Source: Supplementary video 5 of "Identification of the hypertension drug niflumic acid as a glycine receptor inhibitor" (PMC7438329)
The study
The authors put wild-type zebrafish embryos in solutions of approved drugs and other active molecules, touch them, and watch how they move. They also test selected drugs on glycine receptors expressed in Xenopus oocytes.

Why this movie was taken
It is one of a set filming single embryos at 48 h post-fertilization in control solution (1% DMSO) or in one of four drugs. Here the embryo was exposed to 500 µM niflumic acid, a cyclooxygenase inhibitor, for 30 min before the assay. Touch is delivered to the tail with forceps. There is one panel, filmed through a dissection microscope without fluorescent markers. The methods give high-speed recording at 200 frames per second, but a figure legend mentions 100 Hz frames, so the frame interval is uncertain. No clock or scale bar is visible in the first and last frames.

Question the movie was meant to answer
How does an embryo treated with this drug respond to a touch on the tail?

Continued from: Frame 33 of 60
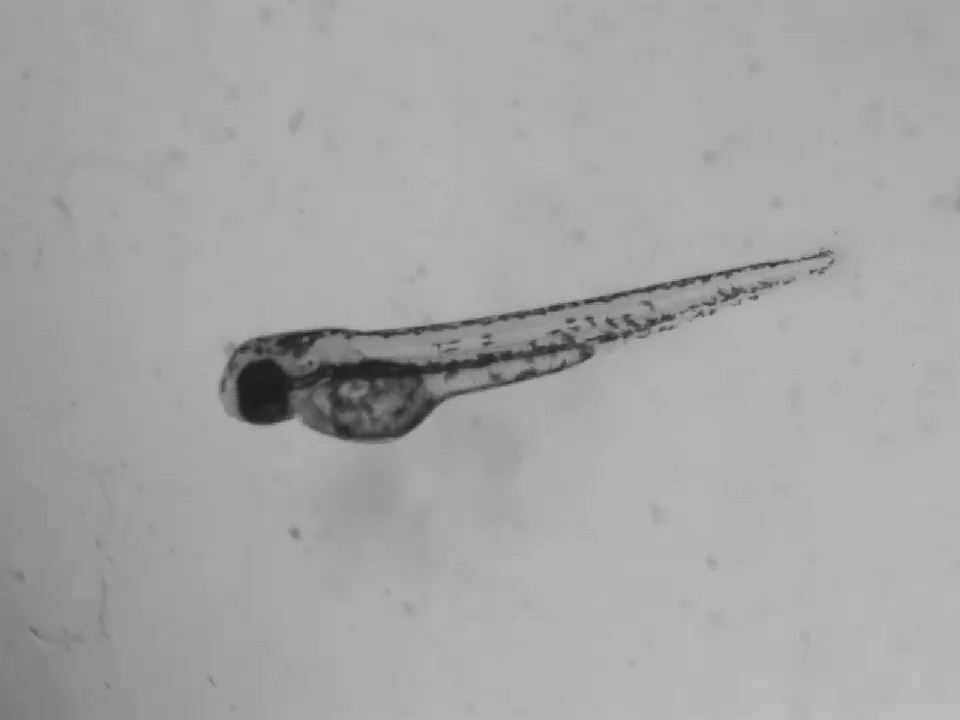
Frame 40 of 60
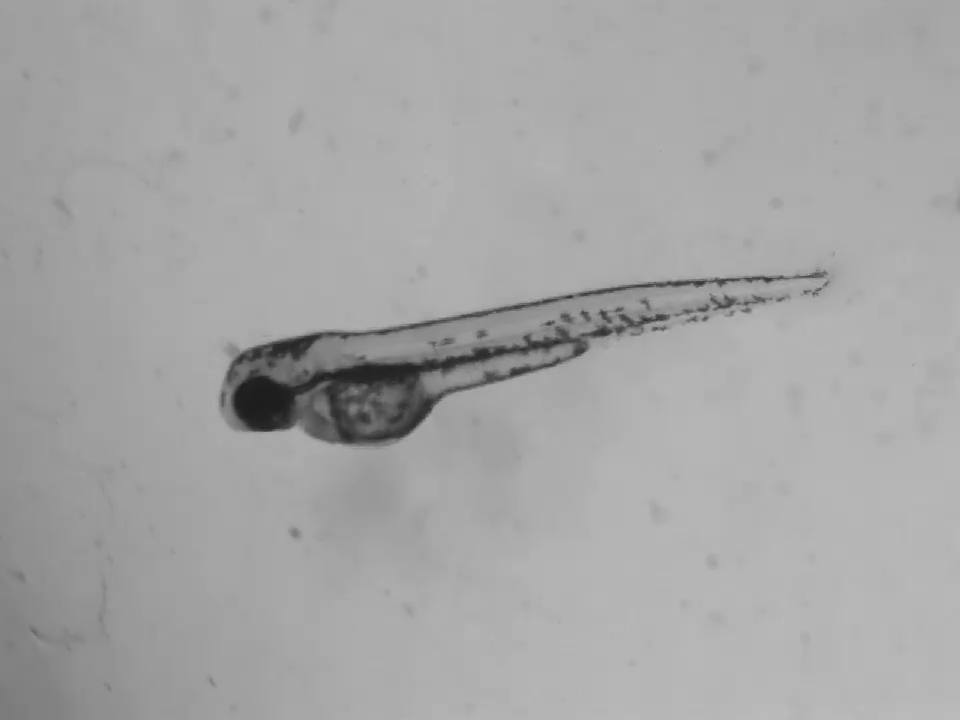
The embryo has probably begun a second, active movement, separate from the brief shortening that followed the touch. The body holds still for the first two or three frames, then the head starts to roll and dip ventrally. As the roll continues, the tail also swings ventrally and the mid-trunk rises slightly, arching the back. The two eyes come to lie one behind the other and the dorsal melanophore stripe thins to an edge, showing that the embryo is rotating about its long axis.

A sudden start after stillness, with the forceps gone, points to muscle drive more than recoil, though passive toppling remains possible. Roll is expected when one flank contracts in an embryo on its side, bending it toward or away from the camera. Nose-to-tail-tip distance falls by under one percent, the mid-trunk flank keeps its length and the back no longer hollows, so this is not a repeat of the two-sided shortening. A movement starting over 20 frames after contact may be a late part of the touch response or spontaneous activity.

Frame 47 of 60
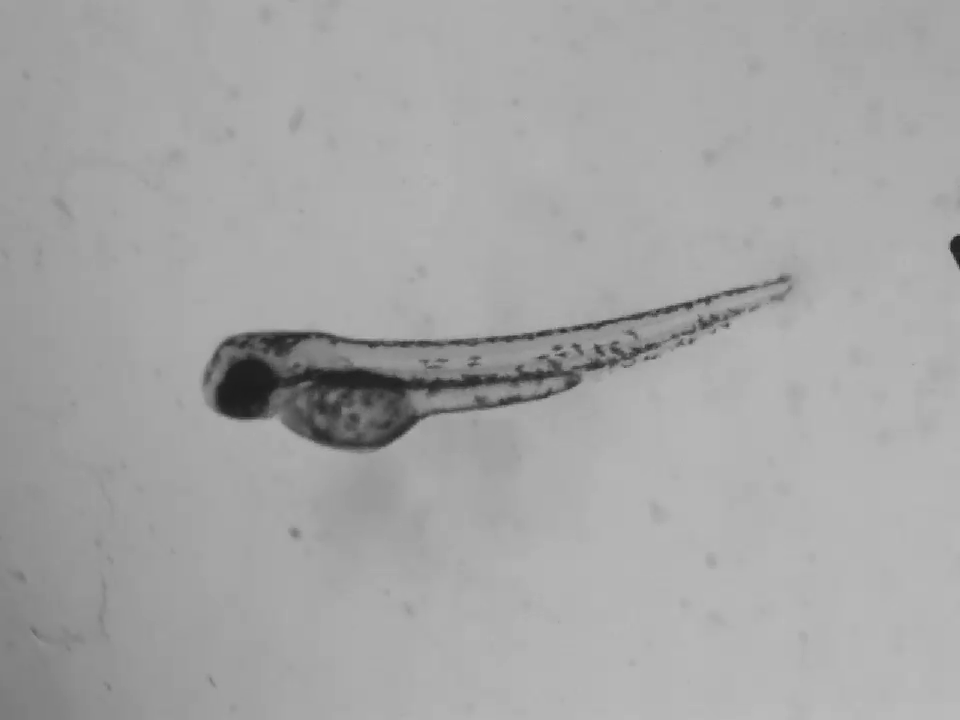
The embryo's second movement continues and reverses, and it is probably muscle-driven. After a near pause, the body rolls back the other way: the eyes, which had lain one behind the other, separate again, while the mid-trunk sinks and the back changes from arched to hollow. The head advances by about three percent of body length and stops, but the tail tip keeps drawing headward.

The foreshortening travels tailward. The mid-trunk flank loses about two percent and regains it, then the tail base loses up to seven percent, and the tail tip draws in last. Nose-to-tail-tip distance falls by about four percent in all, almost all of it behind the yolk extension. Two-sided contraction of the whole trunk should have kept the trunk short as well, so a bend passing down the body and swinging the tail toward or away from the camera is more likely. The slight softening of the tail-tip pigment while the trunk stays sharp supports this, although movement blur may add to it. Weak bilateral pull in the tail remains possible.

The forceps reappear well beyond the tail only after movement had begun, so they did not start it; water flow could still add to it. A reversing roll and a bend that travels from trunk to tail resemble a single slow cycle of swimming, and weaken passive toppling.

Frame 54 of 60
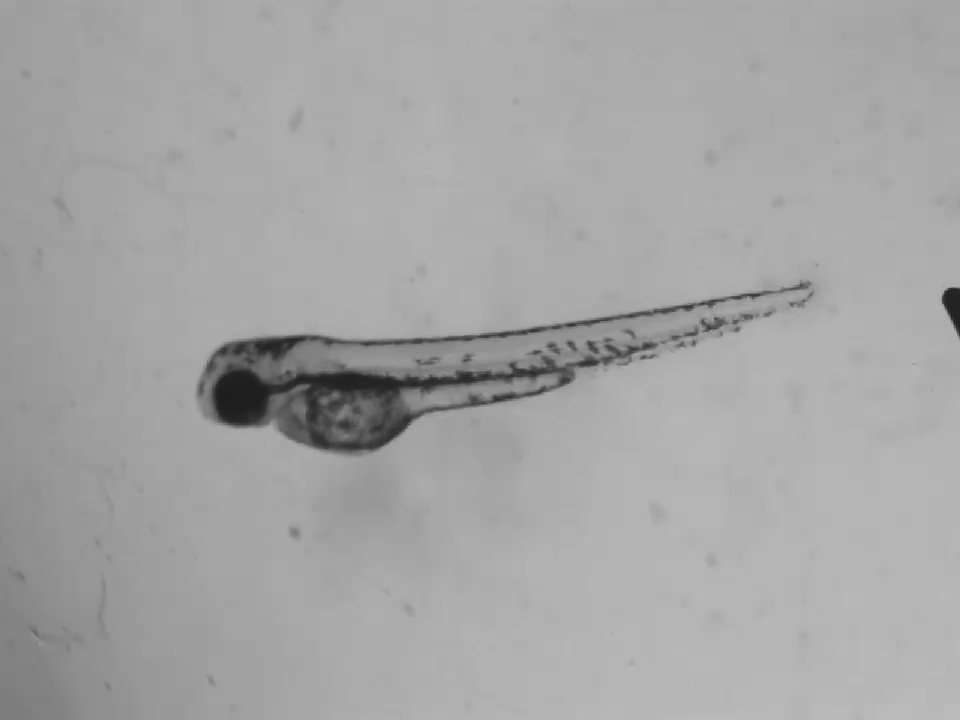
The embryo now unbends its tail, ending this slow movement without a swimming bout. Tail length holds near its minimum for about two frames, then recovers fastest over the next two and more gradually after that. Nose-to-tail-tip distance grows by nearly five percent, almost entirely behind the yolk extension, undoing the earlier shortening. The head dips ventrally and drifts slightly forward, and the hollow back straightens.

Full recovery with trunk length unchanged supports the reading that the tail had swung toward or away from the camera, probably by one-sided contraction, more than a bilateral pull. The decelerating return suggests that flank relaxing, with elastic recoil, though gentle opposite-flank contraction could contribute. The forceps draw a little nearer but never reach the tail.

Bending and return span over ten frames. The control embryo of this set reverses its bend about every two frames while escaping, so this movement is several times slower than a normal escape beat. It fits weak or poorly sustained locomotor drive, or spontaneous movement. Unlike the shortening just after the touch, it gives no sign that both flanks are pulling together.

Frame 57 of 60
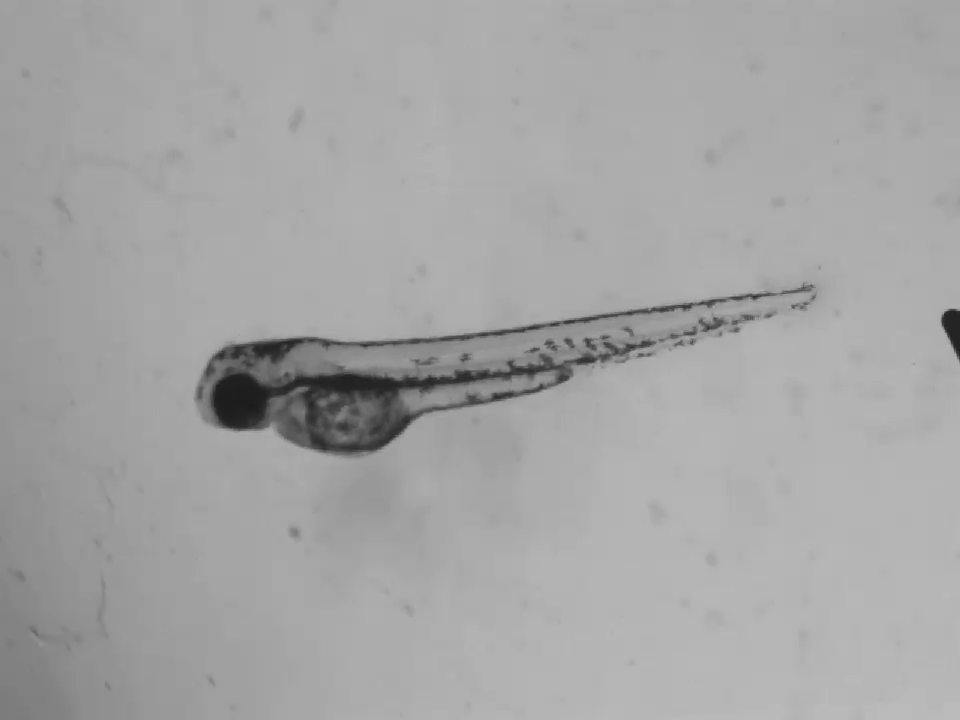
The embryo's axial muscle is finishing its relaxation, and no second bend follows. The tail extends only slightly further, lengthening eye-to-tail-tip distance by about half a percent, while the head and yolk sink a little ventrally in small steps. The flank melanophores shift slightly, which suggests a slight residual roll.

This slowing creep fits passive settling as muscle force and elastic strain fade. If the opposite flank had driven the return strongly, the tail would probably have overshot and foreshortened again. That does not happen, which makes the opposite-flank contribution considered last time less likely. Swimming needs spinal circuits to excite the two flanks alternately for several cycles; here the network has not visibly sustained that rhythm.

The forceps move ventrally beyond the tail without touching it, so this is not a test of a second touch. Weak drive or an isolated spontaneous movement remains plausible, and neither can be pinned on niflumic acid from this embryo alone.

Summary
In zebrafish, tail touch excites Rohon-Beard neurons. Hindbrain and spinal neurons then drive axial muscle, while crossed glycinergic inhibition keeps the two flanks from contracting together. Times here are frame numbers, because each frame may represent 5 or 10 ms.

The embryo lay straight and still through frame 10. By frames 12–14 the forceps were lifting its tail dorsally, mostly passively, and touch endings were probably stimulated. From frame 16, about four frames after the tail was first displaced, the trunk flexed dorsally and shortened: the mid-trunk flank drew in by four to five percent and the whole body by about two and a half percent at frame 18. Most of this had gone by frame 22. It was probably a brief, weak pull by both flanks. The embryo was nearly quiet until frame 35. It then rolled one way and back while a slow bend passed from trunk to tail, foreshortening the body by about five percent at frame 48. The tail unbent by frame 54 and settled by frame 57. No rapid C-bend or sustained swimming was visible.

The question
The movie answers the question for one embryo. Touch on the tail was followed promptly by a small, brief shortening with dorsal flexion (frames 16–21), and not by an escape. The authors' own description of this movie is that the drug caused bilateral contraction and shortening of the body; the frames fit that, at small scale. The control embryo of the set bends to one side three to four frames after its tail moves and swims out of view within about a dozen frames. The strychnine-treated embryo takes up the same hollow-backed, shortened posture as this one, but shortens by about eight percent and for longer.

The response was therefore weak but not delayed, and it lacked the left-right alternation of the control. This is the pattern expected if niflumic acid reduces crossed glycinergic inhibition; the drug is known to block glycine receptors (PMC5432571). One side-lying embryo, without recordings from both flanks, cannot prove that, and a foreshortened one-sided bend is not fully excluded.

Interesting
1. The trunk shortened below its resting length as the forceps left, at about the delay of the control's escape, and relaxed within a few frames (frames 16–21). This could be co-contraction from reduced glycinergic inhibition, milder than with strychnine because block is partial or the touch was light. Confidence is moderate. Filming from above, recording both flanks, a dose series and repeating the push in paralysed embryos would test it.

2. A second, slow movement began about 20 frames after contact, with the roll reversing and the bend travelling from trunk to tail (frames 36–54). It may be a single weak cycle of swimming that follows the first contraction, or a spontaneous movement. I am moderately confident in muscle drive but not in its link to touch. Repeated touches, no-touch trials and motor-nerve recordings, with and without drug, would test this.

3. The head ended about four percent of body length farther forward at frame 57 than at frame 33, while dish debris stayed put; this took it only about one percent ahead of where it began, because the touch and shortening had first moved it tailward. The travelling bend may have produced some thrust, but flow from the returning forceps could have carried the embryo. Confidence in the cause is low. Tracer particles and the same forceps motion beside paralysed embryos would test it.

